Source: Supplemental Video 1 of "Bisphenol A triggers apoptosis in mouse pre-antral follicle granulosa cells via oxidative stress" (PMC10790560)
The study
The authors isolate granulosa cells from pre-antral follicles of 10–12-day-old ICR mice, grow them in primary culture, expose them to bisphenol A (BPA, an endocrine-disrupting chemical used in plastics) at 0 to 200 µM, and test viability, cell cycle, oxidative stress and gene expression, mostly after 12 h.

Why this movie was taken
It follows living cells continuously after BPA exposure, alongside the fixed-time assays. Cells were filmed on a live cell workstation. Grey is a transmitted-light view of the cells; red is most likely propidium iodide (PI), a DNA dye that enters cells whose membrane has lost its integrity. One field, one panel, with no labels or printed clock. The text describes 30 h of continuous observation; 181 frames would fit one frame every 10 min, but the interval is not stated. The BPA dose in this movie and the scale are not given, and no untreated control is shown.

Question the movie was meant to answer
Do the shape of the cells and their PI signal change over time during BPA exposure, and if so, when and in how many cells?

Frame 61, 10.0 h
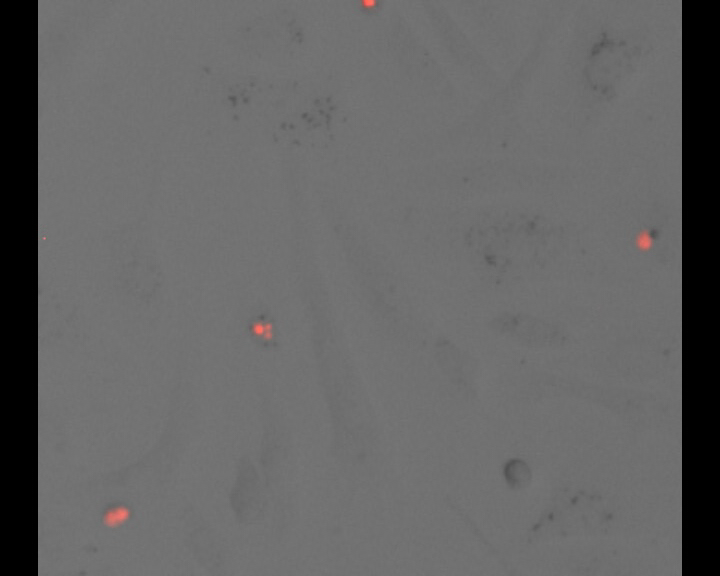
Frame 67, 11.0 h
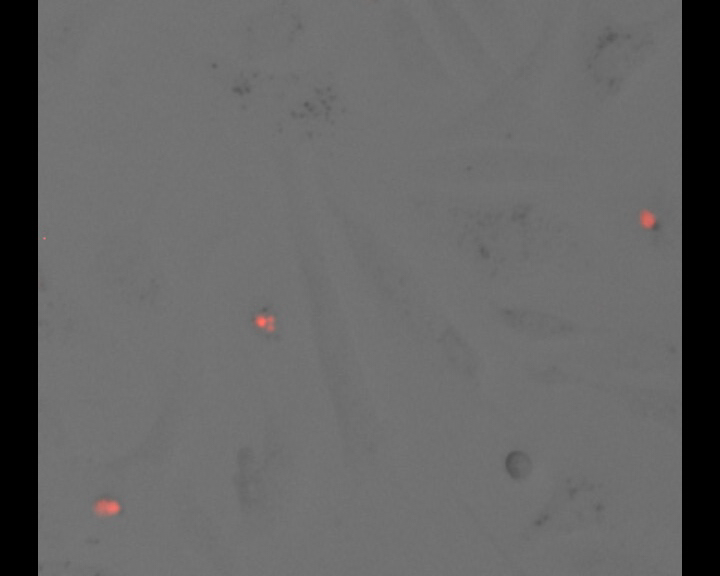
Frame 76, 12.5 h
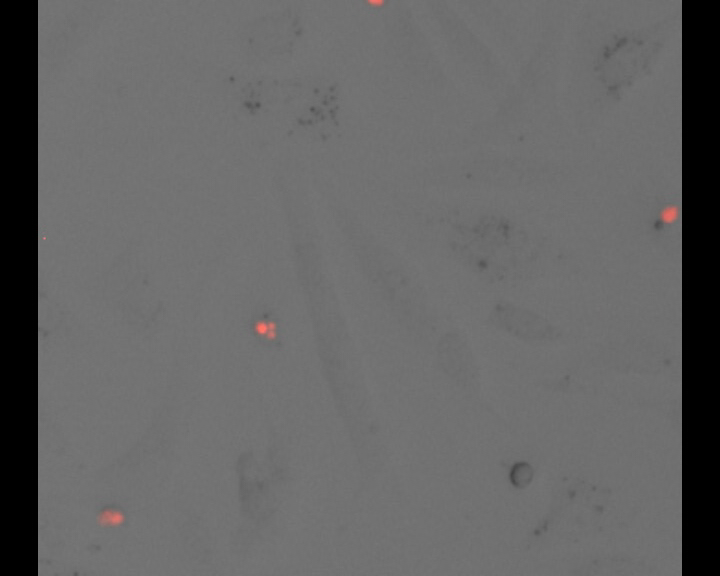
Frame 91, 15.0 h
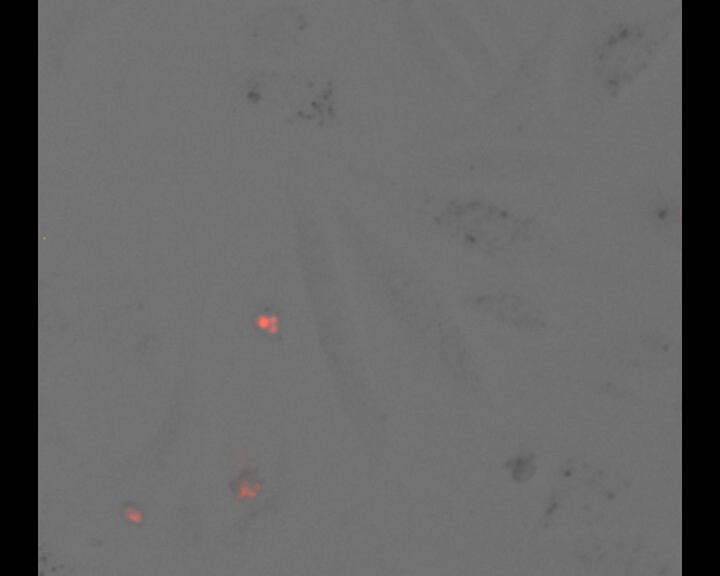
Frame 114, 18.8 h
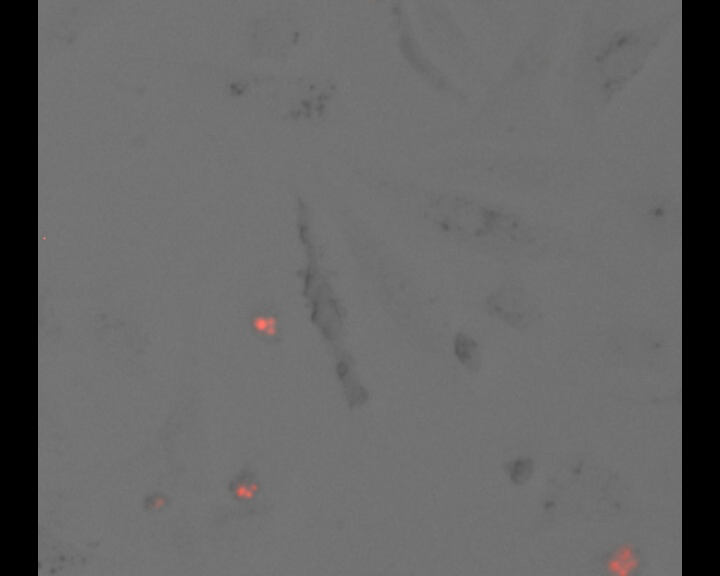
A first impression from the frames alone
One corpse loses nearly all its PI signal before visible capture, while the first dead cell stays bright. Seen in frames: the lower-left corpse fades progressively from about 11-12.5 h and is almost PI-negative by 22.5 h. Its dark body remains and the first dead cell, in the same field, stays bright. Field-wide bleaching, focus or dye depletion does not explain this. The signal falls before the corpse is clearly inside the spindle-shaped cell at about 24 h. It begins around the time the corpse stops drifting freely, next to a very thin spread cell. Inference: either a thin cell enclosed it hours earlier than the transmitted light reveals, with lysosomal digestion of DNA, or this corpse carries its own active nuclease. Loss of PI can therefore be a stage after death, and endpoint PI counts would miss such a corpse.

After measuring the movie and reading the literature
One dead cell of nine loses its stain
In one movie, 1 of 9 red-stained dead cells or nuclei that could be followed to the end lost all its red DNA stain over about 12 hours while its body stayed visible and was later carried into a neighbouring cell; why the stain went is untested.

What cannot be shown comes first. The movie has no membrane, histone or lysosome label and no untreated control, so the cause of the fade and any link to BPA are untested. My one motion test did not favour attachment to the neighbour: tissue on both sides moved with the body at f120-144, and at f96 the body moved with the far side.

What is seen is firm but single. One PI-positive body enters at lower left at about frame 44, already red. Its integrated red holds near 27,000-29,000 to about frame 67, then falls to half by frame 84, a tenth by frame 112 and 2% by frame 137, and is zero after about frame 142. The dark body persists and is continuous through the last red frames. It is 1 of 9 red bodies or nuclei followed. The other 8 keep their red, although three were followed for only 5-6 h, leaving five full-length comparisons. Two of these lost about a third soon after appearing and then held or recovered, and the first corpse is partly clipped, dips near frame 56 and drifts down 12% late. Partial change is therefore common; complete loss was seen once. Unclipped nuclei that hold or gain red exclude field-wide bleaching and dye depletion, and the body stays sharp apart from a brief dip at f92.

Why did it fade? The tip of a spindle-shaped cell meets the corpse at f47-53, two to three hours before the total falls. The corpse then settles beside a faint sheet, rises with a bright rim behind it, and after f140 is drawn into and carried by the spindle cell. This order favours capture by the neighbour and digestion of the DNA, at about 55%. Against it, the dark tip separates from the body by f57-59, the sheet may belong to another cell, visible uptake follows the loss of red, and a second corpse touched by a spread cell stays bright. A nuclease special to this corpse, or digestion at an open contact, remains possible.

The source paper mentions the movie only as PI-positive cells from 10 h and apoptosis of most by 30 h; Figs 1-4 and Additional file 1 do not follow PI over time. Nearest in print, ordinary cells pull in dye-positive dead peers that reach a Lamp1 compartment (PMC6796833), and DNase II digests engulfed DNA. What is new is one timed PI trace in a follicle-cell culture. An endpoint count after 23 h would miss this one corpse; how often that happens cannot be said from one movie.

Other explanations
1) Nuclease of the corpse itself or of the medium, about 25%. For: fading precedes visible internalisation; the medium has 10% FBS; two other bodies lose about a third early. Against: the 5 full-length comparison bodies do not go to zero, so a medium nuclease alone is unlikely; a state special to this corpse, which entered already red, is not excluded.
2) Digestion at an open contact or cup, about 10%. For: fade follows contact and precedes uptake. Against: known to me only from an abstract on macrophages (opening it gave reference-list hits only). Not separable here.
3) Dye loss, quenching or sealing off with DNA intact, about 7%. Against: the red shrinks to a spot as well as dimming. No second DNA marker.
4) Focus, local bleaching or display, about 2%. Against: body sharp, fader unclipped, unclipped nuclei hold or gain red. For: a focus excursion near f55 affects other bodies, but it recovers before the fade.
5) Another object after 20 h, under 1%: excluded by frame-by-frame continuity.
Field-wide dye depletion is excluded by nuclei gaining red late in the movie.

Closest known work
Nearest: PMC6796833 (opened). Live NIH3T3/L929 cells engulf dead peers; a pseudopod touches and pulls the corpse in; corpses colocalise with Lamp1; almost all engulfed corpses are Sytox-positive. Same: a dye-positive corpse taken in by an ordinary neighbour. Differs: passages read do not follow dye loss over time; no ovarian cells. Left as new: one timed trace of PI going to zero in one corpse before visible internalisation, in an ovarian follicle culture.
PMC3324561 (opened in part): DNase II in phagolysosomes of professional or neighbouring cells does final digestion of engulfed DNA; fixed sections.
PMC5624876 (opened in part): time-lapse of cells degraded inside neighbours, stages about 1, 7, 3, 3 and >24 h; tumour lines, inner cell enters alive.
PMC7612538 (opened in part): uptake and acidification in fly macrophages, faster.
PMC5712531 (opened in part): review of non-professional clearance, fly ovary.
PMC8323900 (opened in part): serum DNases dissolve DNA in necrotic cells; supports rival 1.
PMC13649258 (opened, reference hits only; abstract): DNase at the macrophage cup; supports rival 2.
Title/abstract searches for PI loss by time-lapse and for granulosa phagocytosis gave no direct match; this is weak evidence of absence.

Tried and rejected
Focus loss: brief dip near f92 only. Object swap: continuous. Display clipping: none in the fader after about f56, but it weakens (264,325) as a control, so unclipped nuclei were used. Stage jitter: corrected against (264,325), r=0.99 with whole-field registration. Patch-motion test of attachment: did not discriminate spindle side from far side, so I no longer count it in favour. A second fader: the dim red clump at f19-27 jumps and vanishes abruptly by f28, so it floated off. Right-edge corpse: red until it leaves; the red body entering there at f172 cannot be matched to it. Random-disc background test: uninformative, background red quantised to 0. Not run: a systematic contact-versus-fade score for all bodies; with one fader it could not be decisive.

